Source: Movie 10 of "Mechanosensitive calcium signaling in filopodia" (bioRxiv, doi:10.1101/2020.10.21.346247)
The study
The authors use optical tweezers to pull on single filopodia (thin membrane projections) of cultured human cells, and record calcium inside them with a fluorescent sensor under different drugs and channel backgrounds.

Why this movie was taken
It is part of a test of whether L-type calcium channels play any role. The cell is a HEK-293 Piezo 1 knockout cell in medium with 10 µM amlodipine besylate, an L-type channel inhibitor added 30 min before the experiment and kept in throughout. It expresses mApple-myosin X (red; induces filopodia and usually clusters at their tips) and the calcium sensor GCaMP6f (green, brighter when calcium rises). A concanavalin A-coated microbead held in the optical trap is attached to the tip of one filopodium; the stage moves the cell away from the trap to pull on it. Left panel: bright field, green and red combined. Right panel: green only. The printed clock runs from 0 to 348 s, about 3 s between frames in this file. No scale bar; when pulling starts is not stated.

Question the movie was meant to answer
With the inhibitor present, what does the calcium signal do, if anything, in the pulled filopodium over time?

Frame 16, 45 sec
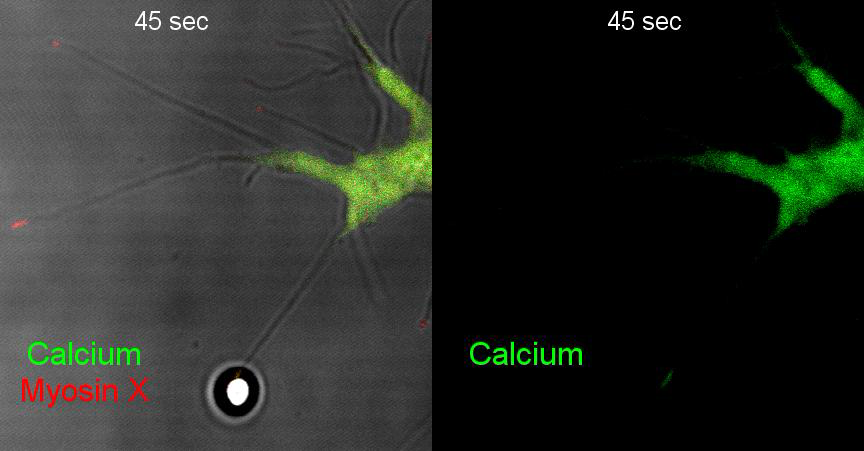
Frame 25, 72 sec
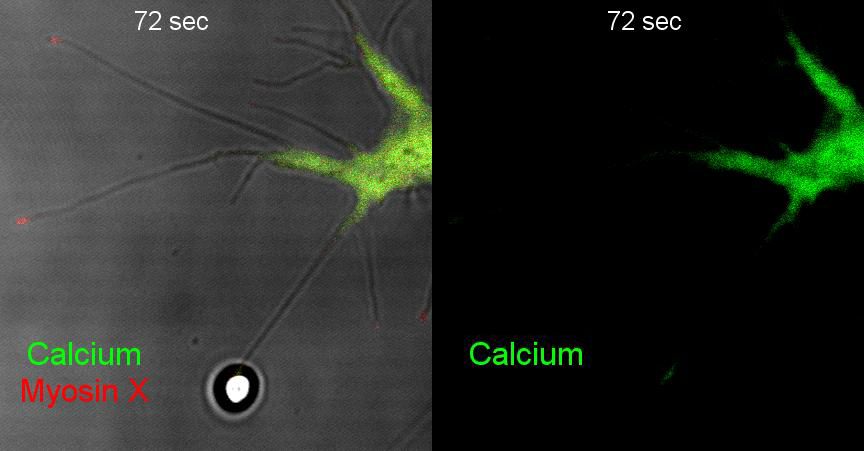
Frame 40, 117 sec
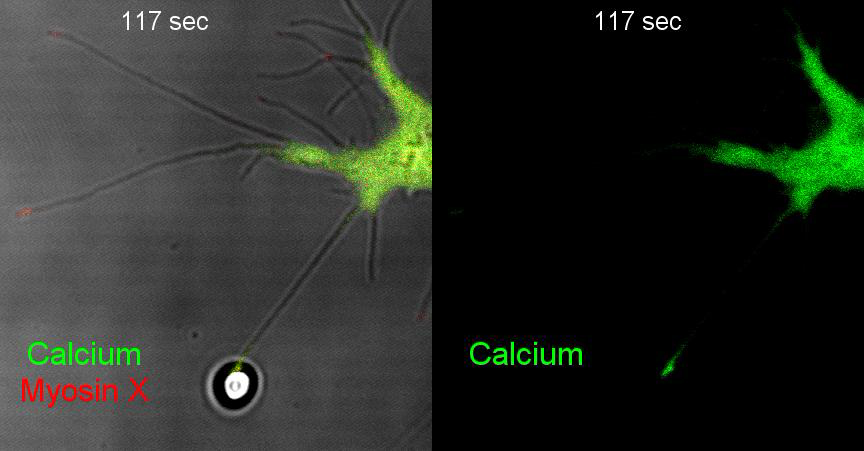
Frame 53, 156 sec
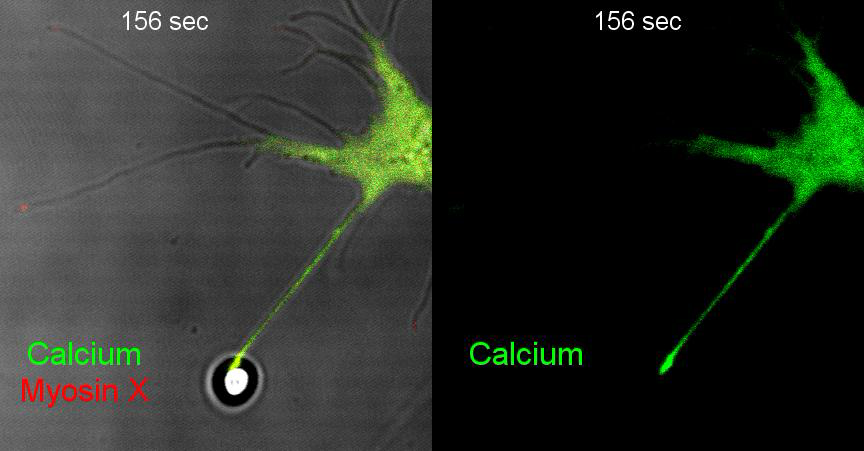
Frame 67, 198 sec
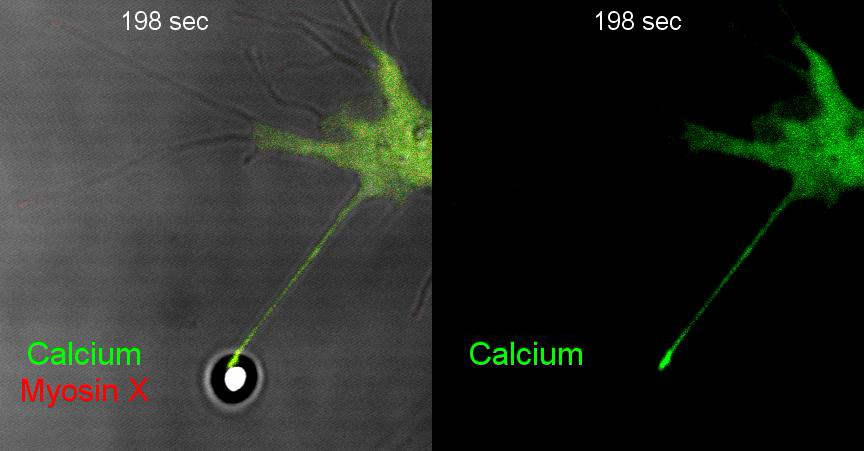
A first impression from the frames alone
Delayed, tip-first, repeated calcium transients despite Piezo1 loss and amlodipine. Seen: the stage pulls steadily from the start, but the shaft stays dark until 81 s. The tip jumps at 84 s, the whole shaft is lit at 87 s, and it is dark again within a few seconds. Flashes repeat at 96 s and 102-105 s. After near-darkness at 120-123 s the tip returns first and the shaft fills by 135 s. The bead's appearance changes around the same time as the first flash (a focus or axial shift), but the shaft is dark again at 99 s with that appearance unchanged, so focus does not explain the flash. Known: GCaMP6f reports calcium, and Piezo1 and (if the block is complete) L-type routes are removed. Inference: another channel at or near the loaded tip opens in bursts once a strain, force or membrane-actin slip threshold is crossed. A spontaneous event or a bead-contact (lectin clustering) response remains possible.

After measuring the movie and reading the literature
Pulled filopodium flashes calcium despite an L-type blocker
In the one filopodium filmed here, the bead-held tip and then the whole length repeatedly light up with calcium during pulling although Piezo1 is missing and an L-type channel blocker is present; the paper already reports and plots it as an example of the 13 of 23 treated filopodia that still respond.

What cannot be tested here comes first: this filopodium has no unpulled control, no calcium-free period, no proof of L-type block and no inert volume marker. The movie shows that flashes happen, not which channel makes them.

The observation holds for one filopodium in one cell. Following the bead-held tip, the shaft sits at the display floor until 81 s. At 84 s the tip jumps from 22 to 173 while mid-shaft reads 8; at 87 s mid-shaft reads 86; by 90-93 s the shaft is dark. A mostly distal flash follows at 96 s, full flashes at 102-105 s, and a slow return at 126-135 s. The tip visibly leads in 2 of the 3 fillings; the third is unresolved at 3 s per frame. The bead leaves its resting position only from about 40 s, so 'pulls steadily from the start' needs amending as far as load is concerned.

Focus is a poor explanation. The bead image drifts slowly and is reset at 123 s; the reset dims the cell body but the tip and shaft stay dark, and two bystander regions never flash. Some measurements cut the other way: shaft contrast is deeper at 87 and 102 s, though not at four other flash frames, and red rises with green, so no clean volume control exists. The floor is clipped and the tip saturates.

Of five other movies, three show shaft signals (2B, 5A, 6), with a clear tip lead in 2B. The shaft stays near zero in suppressed amlodipine Movie 9 and EGTA Movie 7, although their tips brighten, so a tip rise alone is weak evidence of influx.

The reader's inference, another tip channel opening at a threshold, is only partly supported. Force-linked influx is likely from the paper's groups: shaft signal lost in 10 of 10 EGTA filopodia and kept in thapsigargin. But residual L-type current explains the movie as well as a second channel. One smooth bead trace gives no threshold; my rough 140 pN at first flash lies within the scatter of Fig S1 (about 20-185 pN).

The source already has it. Movie 10 is the retained example among 13 of 23 filopodia, and Fig 4F plots this filopodium with the same bursts. The text calls tip-to-base spread a general trend, admits the partial drug effect is unexplained and suggests upstream sodium channels. The nearest outside paper opened, on growth cones, has tip-weighted oscillating entry through STIM1/TRPC1 without force. Nothing is left as new beyond frame timing; verified block or CACNA1C knockout would settle the residual route.

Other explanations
1. Spontaneous or bead-contact event (about 0.14). For: bead-bound force-free filopodia fire in 2 of 8, unperturbed in about 12%; ConA no-force filopodia reach about 0.33 in Fig 5 column 8 (n = 10); no unpulled control here. Against: those give one or two bursts of about 18 s, whereas this train lasts minutes and starts while bead displacement rises. 
2. Focus or display artefact (about 0.02). For: slow focus drift, refocus at 123 s, clipped floor, deeper shaft contrast at 87 and 102 s. Against: flashes of 3-6 s without matching change in bead, cell body or bystanders; the refocus itself gave no flash; 4 flash frames show no contrast change. 
3. Volume or thickness change (about 0.04). For: red rises with green (shaft red-minus-blue 0.1-0.3 off, 7-12 on), and the 87 and 102 s contrast change. Against: whole-shaft rise from the floor and back in 3-6 s. Red pixel noise weakly follows green (high-pass correlation 0.03-0.23), so bleed-through versus true red is unresolved. 
4. Store release: other cells respond in thapsigargin; untested in this cell. 
5. TRPV4 or Piezo2: 12 of 12 filopodia respond under TRPV4 inhibitor and Piezo2 mRNA is very low; untested in this cell.

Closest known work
Nearest: the source preprint 10.1101/2020.10.21.346247 (opened): same cell, same trace, same statement that signal is retained. Left as new: only a frame-by-frame timing of this one example, which Fig 4F already plots. 
PMC5146291 (opened): L-type channels at myosin-X filopodia tips, amlodipine reduces filopodia; no pulling, no retained transients under block in the passages read. 
PMC3907062 (opened): oscillatory filopodial calcium entries, 42-59% of entry sites at the tip, dependent on STIM1/TRPC1 in Xenopus growth cones; similar tip-weighted repeated pattern, but spontaneous or netrin-driven, no force. A lead for a non-L-type route, not a test. 
PMC6689027 (abstract only): trapped-bead pulling of myosin-X filopodia; no calcium finding in the abstract. 
PMC9414478 (abstract only): filopodia respond to store-operated entry; no pulling in the abstract. 
PMC5960674 (abstract only): optical-trap force evokes calcium transients in neuroblastoma cells by indentation, not filopodia.

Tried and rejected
Focus as cause: rejected on the 123 s refocus with tip and shaft dark and on steady bystanders; my contrast test was mixed, deeper at 2 flash frames and unchanged at 4. Red as volume control: failed, red rises with green and bleed-through is unsettled. Threshold: bead displacement rises smoothly with no jump at 84 s, so one trace gives an onset value, not a threshold. Tip rise as proof of influx: weakened, since tips also brighten in Movies 9 and 7. Stage speed by phase correlation: ambiguous, unused. Fixed-axis comparison mislocated the tips in Movies 9 and 7, so its tip numbers are only a rough guide. First kymograph run returned nothing and was redone. A search for amlodipine block in HEK cells found mainly clinical papers.

